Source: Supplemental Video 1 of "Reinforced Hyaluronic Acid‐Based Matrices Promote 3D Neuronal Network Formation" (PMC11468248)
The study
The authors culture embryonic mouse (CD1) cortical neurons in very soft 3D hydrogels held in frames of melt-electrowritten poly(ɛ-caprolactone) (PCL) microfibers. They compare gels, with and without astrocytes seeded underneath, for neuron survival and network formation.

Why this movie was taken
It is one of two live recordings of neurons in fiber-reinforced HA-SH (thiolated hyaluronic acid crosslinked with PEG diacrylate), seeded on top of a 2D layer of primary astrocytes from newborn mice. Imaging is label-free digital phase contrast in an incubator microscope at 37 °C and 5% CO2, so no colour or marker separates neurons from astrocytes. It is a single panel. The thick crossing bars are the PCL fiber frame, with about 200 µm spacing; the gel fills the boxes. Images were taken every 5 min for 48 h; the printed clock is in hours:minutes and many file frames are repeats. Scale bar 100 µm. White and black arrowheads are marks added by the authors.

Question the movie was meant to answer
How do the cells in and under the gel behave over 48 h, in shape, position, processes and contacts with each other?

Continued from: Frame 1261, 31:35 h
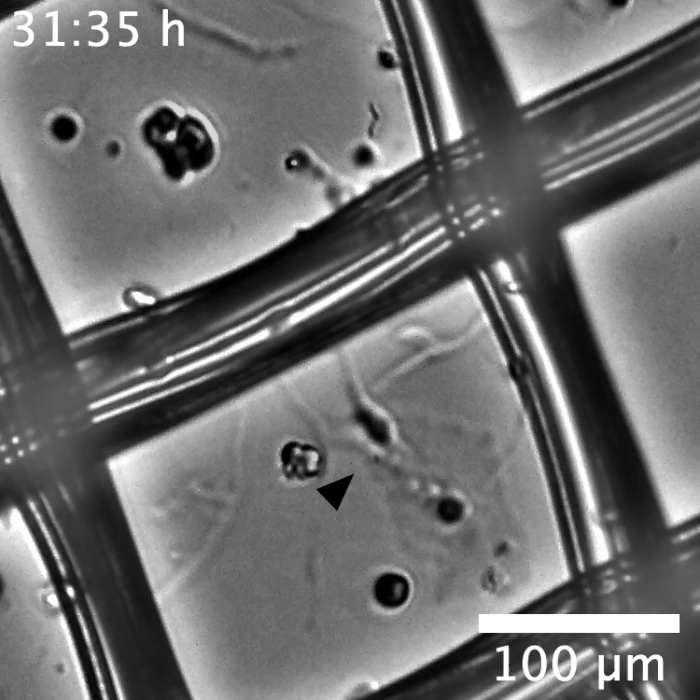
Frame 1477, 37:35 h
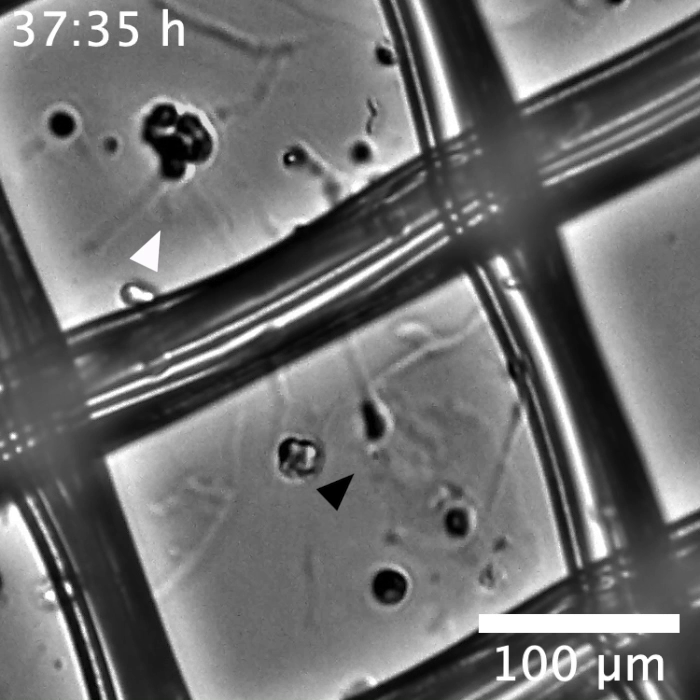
The clump in the upper box, static for 31 hours, now sends out several processes. A short extension at 32:35 reaches about 50 µm by 34:35 and then gains little, while thinner ones fan toward the fiber. The authors mark it as neurite growth. On the clump's opposite side, a strand with a dark leading tip advances and joins the line of the older long process by 37:05; contact or overlap cannot be told apart. Radial outgrowth from an intact aggregate suggests neurites pulled out by growth cones and stiffened by microtubules, although glial processes are possible. At least some cells there are alive. A finer strand, 35–50 µm long, runs intermittently from beside an isolated round cell toward the clump's main process, so that cell may be sprouting too, or a process may pass beneath it.

The migrating cell stalls: it turns sideways, rounds up, then becomes teardrop-shaped with its process to the fiber, without net advance. Nearby, a thick process from the upper fiber peaks at 36:35, almost reaching the lobed cluster, then thins. The fiber's distortion has smoothed by then, so a cell there probably probed the box and withdrew. From about 36:35 a process from the right-hand fiber also regrows, reaching nearly 60 µm and passing close beside the dark round cell, which drifts about 9 µm farther.

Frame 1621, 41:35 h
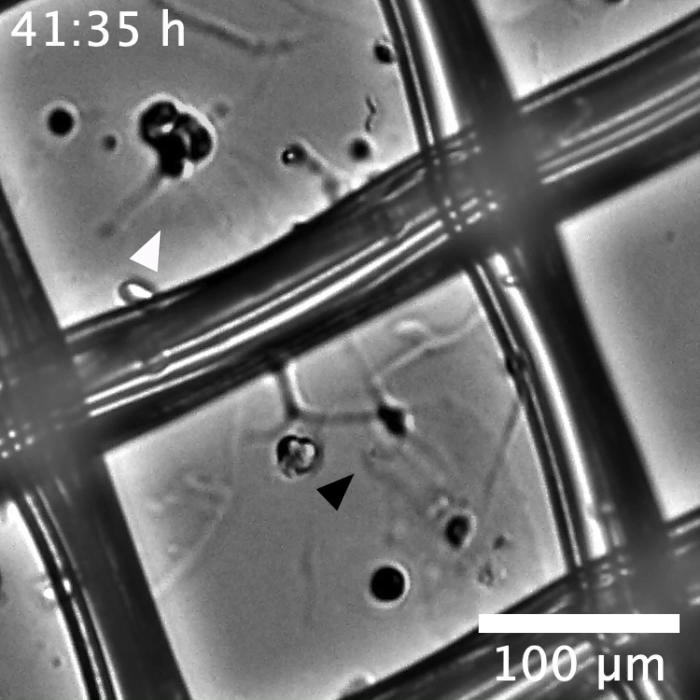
A third cell makes an excursion, and two others build a bridge, in the lower right box. From about 37:40 a dark spindle-shaped body slides out of the right-hand fiber along its regrown process, lies about 45 µm in by 39:05, close beside the dark round cell, then travels back to the fiber by 41:35. A cell body that enters and then reverses along its own process suggests a migrating cell testing the box; without a nuclear label, it could also be a large swelling carried along the process.

A thick process from the upper fiber regrows, reaching the lobed cluster by about 39:35–40:15, so its earlier withdrawal was temporary. At 40:15 the migrating cell puts out a short side branch toward it, and by 40:55 a continuous strand about 40 µm long spans the gap. Growth cones or filopodia exploring the soft gel and adhering, perhaps through cadherins, could do this. The bridge starts out curved, then straightens with a sharp corner by 41:35 as the cell body ends about 11 µm farther away. This suggests tension across a real junction, although overlap remains possible and no synapse is shown.

The upper clump's main process, now thicker and blunt-tipped, shortens from about 50 to 35 µm by 41:25, then begins to lengthen. The thinner ones fade, as does the strand toward the long process, so that possible link was not lasting, or it left focus. The dark round cell shifts about 5 µm and turns oval.

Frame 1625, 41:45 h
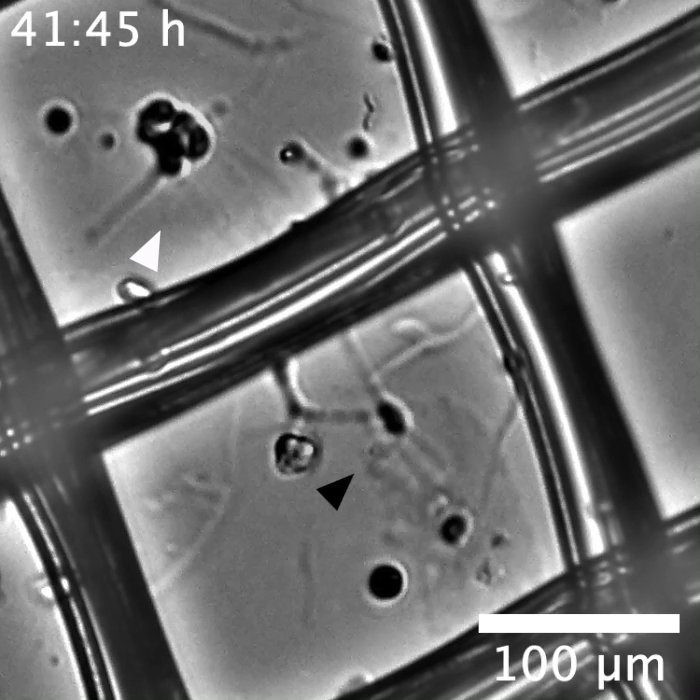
The clump's main process is growing again in the upper box: relative to the clump, its tip advances about 6 µm in ten minutes, taking it from roughly 41 to 47 µm, and its blunt end narrows. Growth cones are known to alternate pauses or retraction with bursts of growth, as actin protrusion grips the gel and microtubules follow, so the earlier shortening was probably such a phase, although an astrocyte process could do the same.

The bridge in the lower box looks momentarily weaker. Its strand turns from smooth to beaded, and a narrow bright gap separates it from the migrating cell, whose body becomes a smoother oval aligned with its own process to the fiber. Loosening of the contact with beading of a slack membrane would look like this. But the gap lies in the cell's bright halo, which could hide a thin link, and the scaffold shifts slightly in the same step, so separation is not shown.

The spread layer becomes more granular, and the dark round cell rounds up with little displacement.

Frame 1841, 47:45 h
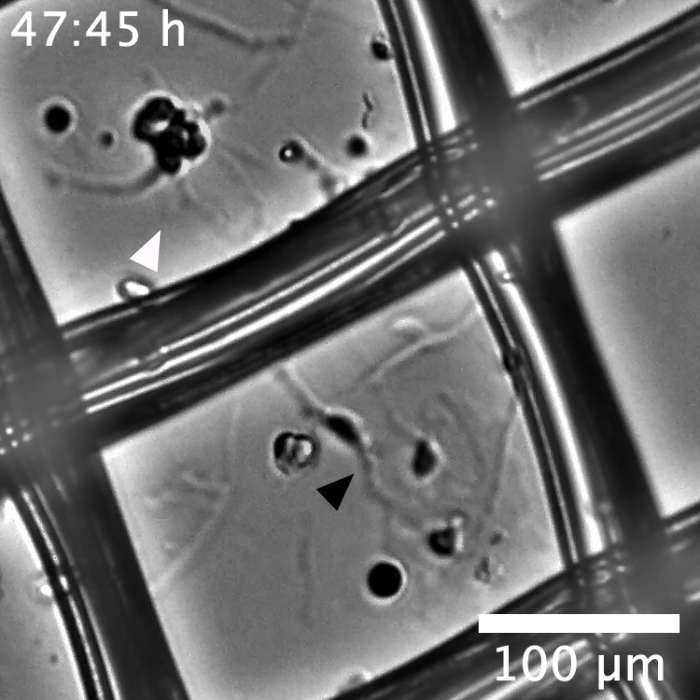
A second motile cell enters the lower right box. A dark body appears in the thick process from the upper fiber at 42:25, is spindle-shaped by 43:45 and lies about 30 µm further in by 47:45, trailing a thin process to the fiber, so the process was a leading process, not just a probe as I had thought. As in the first cell, tension and microtubule motors probably pull the nucleus while actomyosin pushes from behind.

The first bridge does not last: it is faint at 42:45 and gone by 43:45, as the newcomer's leading process swings to the corner of the spread layer, where the authors' interaction arrowhead points. The first migrating cell loses its link to the fiber and moves about 25 µm deeper into the layer. From about 46:35 an arched strand joins the two cells, but it too is gone an hour later. By 47:45 the newcomer's process runs into a strand along the layer's margin that was already visible, making a line of about 55 µm that ends near the now angular dark round cell; contact is unproven.

The upper clump's main process shortens, then regrows along a curved new course. It surges from about 45 to 70 µm between 45:45 and 46:25, holds for an hour, and drops back to about 55 µm by 47:45. Its strand toward the older long process reappears. These contacts are exploratory, not yet a stable network.

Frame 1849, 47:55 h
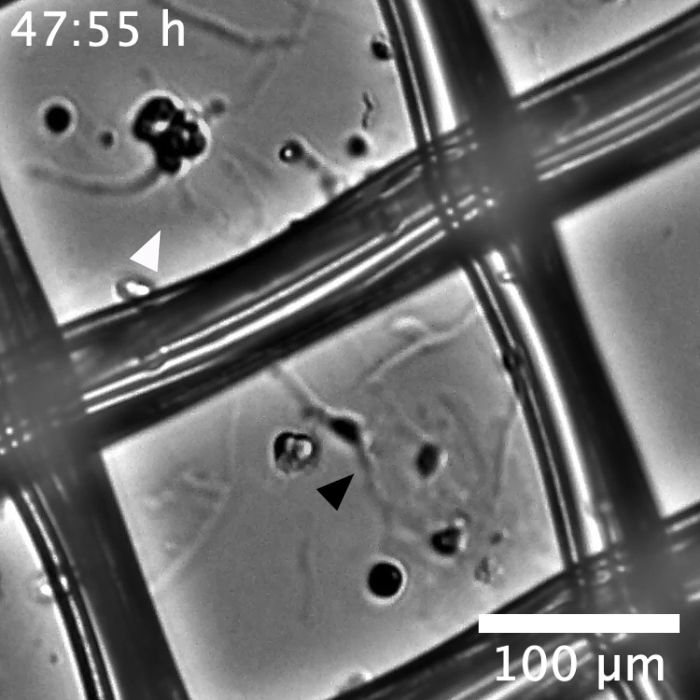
The upper clump's main process is advancing again as the recording closes, soon after its retraction. Its tip moves roughly 10 µm farther from the clump in ten minutes, bringing the process to about 65 µm, with more than half of the gain in the first five minutes. The blunt, dark tip becomes smoother and tapers. The earlier burst also narrowed as it advanced, which fits a growth cone streamlining as microtubules invade it and actin pushes ahead, probably on a neurite, though a glial process remains possible. The finer strands on the fiber side reshape without clear net extension.

In the lower right box, both migrating cells shift only about 2 µm, the newcomer along the line of its leading process. The first becomes more compact and loses its pointed end, probably by retracting a short protrusion. The newcomer's leading process persists, and a faint branch toward the large round cell looks slightly clearer, without demonstrated contact. After almost 48 h, cells here are actively growing and exploring, but no stable network is shown.

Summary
Embryonic neurons dissociated from cortex must survive, regrow processes and find partners, here in soft gel above astrocytes that can supply trophic factors and adhesive matrix. For about the first 20 h, most cells stay round and in place; the main activity is a group in the lower right box, probably astrocytes or other adherent cells, that flattens and keeps remodelling while a dark round cell on it shuttles back and forth. From about 23:35 a process emerges from a fiber, and by 27:35 a cell body has moved into it, as expected if tension and microtubule motors pull the nucleus and actomyosin pushes. From 32:35 the upper clump sends out processes, the longest reaching about 50 µm by 34:35. It later shortens, regrows on a curve to about 70 µm near 46:25, drops back, and is advancing again at about 65 µm at 47:55. Between 37:40 and 41:35 a body slides about 45 µm out of the right-hand fiber and back. Another cell enters from the upper fiber from 42:25. Bridges between cells appear around 40:55 and 46:35, but each is lost within hours, so exploration continues without a proven stable network.

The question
The movie answers the question partly. It shows clearly that some cells change shape, move and extend processes: compare the compact clump at 00:05 and 19:25 with its processes at 37:35 and 47:55, and the lower right box, where migrating bodies are absent at 19:25 but present at 37:35 and 47:55. Many single cells remain round throughout, and no division is demonstrated. Contacts are less certain, because bridges at 40:55 and 46:45 could be overlap at different depths. The authors mark the clump's outgrowth as neurite growth and the lower right box as neuron–astrocyte interaction, but without markers the movie cannot separate neurons from astrocytes, show synapses or determine survival. With no astrocyte-free control here, it cannot show that astrocytes caused the outgrowth.

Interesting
1. Motile bodies emerge at PCL fibers, each along a process it or its neighbourhood extended first: two from the upper fiber stay in the box, one from the right-hand fiber goes in and returns. The fiber may store or guide motile cells. I am fairly sure of the movement, unsure of guidance or identity; cortical neurons migrate on cellular fibers in other cultures (PMC2440755), but glia also move. Tracking many boxes with doublecortin and GFAP reporters, plus blebbistatin or nocodazole, would test route, identity and motor.

2. The clump sprouts after about 32 h, while most isolated cells show no process; one may, where a strand runs from beside it toward the clump. In the authors' second recording a process over 100 µm long grows past a single small cell from about 23 h, in line with a strand crossing the fiber from a clump. Neighbours may supply survival signals or N-cadherin adhesion, or clumps may simply contain healthier cells or glia. Two recordings are weak evidence. Seeding defined aggregates and single cells with viability dye and neuronal labels, with and without N-cadherin blockade, would test this.

3. The dark round cell shuttles over about 25 µm for many hours, travels about 30 µm between 27:35 and 28:35, and becomes angular late. A granule in the layer beneath follows only about a tenth of its steps, so the sheet does not simply carry it. It may be tugged locally, or be motile itself, perhaps a microglial cell, a common contaminant of primary astrocyte cultures (PMC3419615). Confidence in cause is low. Iba1 and viability labels plus embedded beads would separate these.

